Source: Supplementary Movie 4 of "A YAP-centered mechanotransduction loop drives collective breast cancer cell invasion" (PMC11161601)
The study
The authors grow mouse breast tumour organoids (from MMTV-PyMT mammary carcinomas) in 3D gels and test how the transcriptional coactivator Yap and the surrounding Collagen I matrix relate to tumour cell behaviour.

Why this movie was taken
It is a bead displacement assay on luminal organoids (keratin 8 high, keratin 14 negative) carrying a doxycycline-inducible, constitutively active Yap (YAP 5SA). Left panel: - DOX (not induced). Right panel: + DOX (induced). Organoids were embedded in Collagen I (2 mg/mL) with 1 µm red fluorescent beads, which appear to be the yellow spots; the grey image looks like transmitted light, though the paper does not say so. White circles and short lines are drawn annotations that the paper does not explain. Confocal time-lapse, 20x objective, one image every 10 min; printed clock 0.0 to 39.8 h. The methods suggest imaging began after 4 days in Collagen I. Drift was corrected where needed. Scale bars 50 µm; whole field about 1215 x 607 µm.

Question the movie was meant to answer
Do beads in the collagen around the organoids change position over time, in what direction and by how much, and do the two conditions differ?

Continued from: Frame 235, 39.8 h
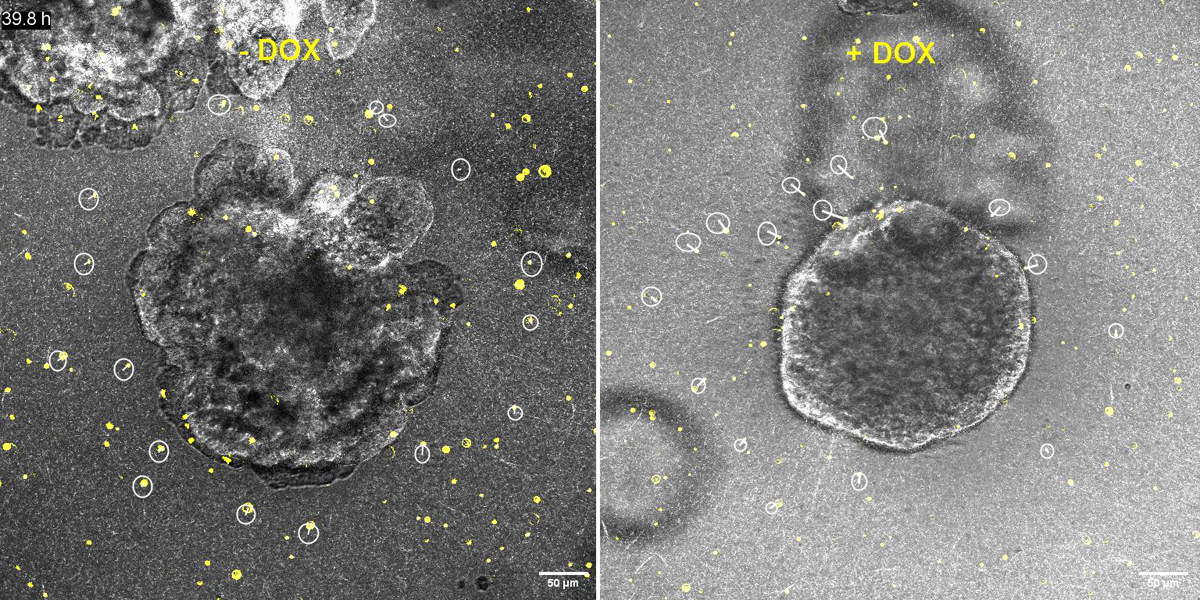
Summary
Each organoid is a cohesive mass of luminal tumour cells. Actomyosin tension passing through integrins can pull collagen inward, while growth pushes it outward; the beads report the balance.

From 0 to 39.8 h the uninduced cells kept enlarging and reshaping their tissue, whose projected area grew by roughly 60% and whose width rose from about 250 to 335 µm. Buds rounded, the attached cluster spread along its parent, and from about 37 h the edge was finely scalloped. Nearby gel beads shifted only slightly.

The Yap 5SA organoid widened by about 11%, mostly before 12 h, then held its size and smooth, slightly angular outline. Its pull on the gel started at the upper-left flank within 5 h, strengthened above the organoid at about 14 to 18 h, involved most sides by 23 h, and levelled off after about 33 h. From about 27 h the gel beside its left flank became streaked toward it, probably by fibre alignment. The tissue did not shrink, so growth alone cannot explain this; cell traction through collagen probably does. Ten-minute steps show almost none of it because it is slow. No cells dispersed from either main organoid.

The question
Largely answered for these two organoids. At 0 h marked beads lie inside their circles and by 39.8 h many lie near their line ends, so the lines show net displacement. Part of it is a shift of about 4 µm shared by the whole gel in each panel, probably residual drift.

With DOX, displacement is mainly inward. After allowing for that shift it is about 19 µm at the upper-left margin, about 10 µm at most nearby upper, upper-left, upper-right and lower sites, and 5 to 6 µm near the left and right sides, with a median near 9 µm within about 225 µm of the organoid's centre. At the right flank, growth probably first pushed a bead about 2 µm outward before it was drawn in. Without DOX the corresponding median is about 3 µm inward, much of it after 27 h, with a last small pull below the organoid.

Induced cells therefore appear to pull harder and earlier. A companion bead movie points the same way: drawn bead paths are shorter when Yap is knocked down. Neighbouring organoids, faded beads, imperfect drift removal and one organoid per condition leave the size and cause of the difference unsettled.

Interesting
1. Pulling and spreading separate. The uninduced edge spreads and scallops, as its neighbour's does from about 27 h, while the Yap 5SA organoid stays smooth. High cortical tension might both load collagen and restrain edge cells. Observation: fairly sure; mechanism: a guess. Test: image myosin and junctions, inhibit ROCK or myosin, and include a DOX-only control.

2. Traction is uneven and leaves a mark on the matrix. The largest displacements lie near the bright upper-left site, present from 0 h, and an out-of-focus organoid; streaks toward the organoid appear beside the left flank. In human mammary organoids such deformation is largely plastic and aligns collagen (PMC8115695). Fairly sure of the streaks, moderately sure of the asymmetry, which drift exaggerates, and unsure of the cause. Test: 3D bead tracking with collagen reflectance imaging, isolated organoids, laser cutting of fibres, and actin disruption at the end to see how much recoils.

3. The uninduced cluster broadens from about 65 to 100 µm, gradually from the start, as the parent lobe rises around its base. New adhesion, proliferation or active spreading could drive this, perhaps towards fusion. Sure of the broadening; focus changes make merging uncertain. Test: label the groups differently, track nuclei in 3D and block E-cadherin.

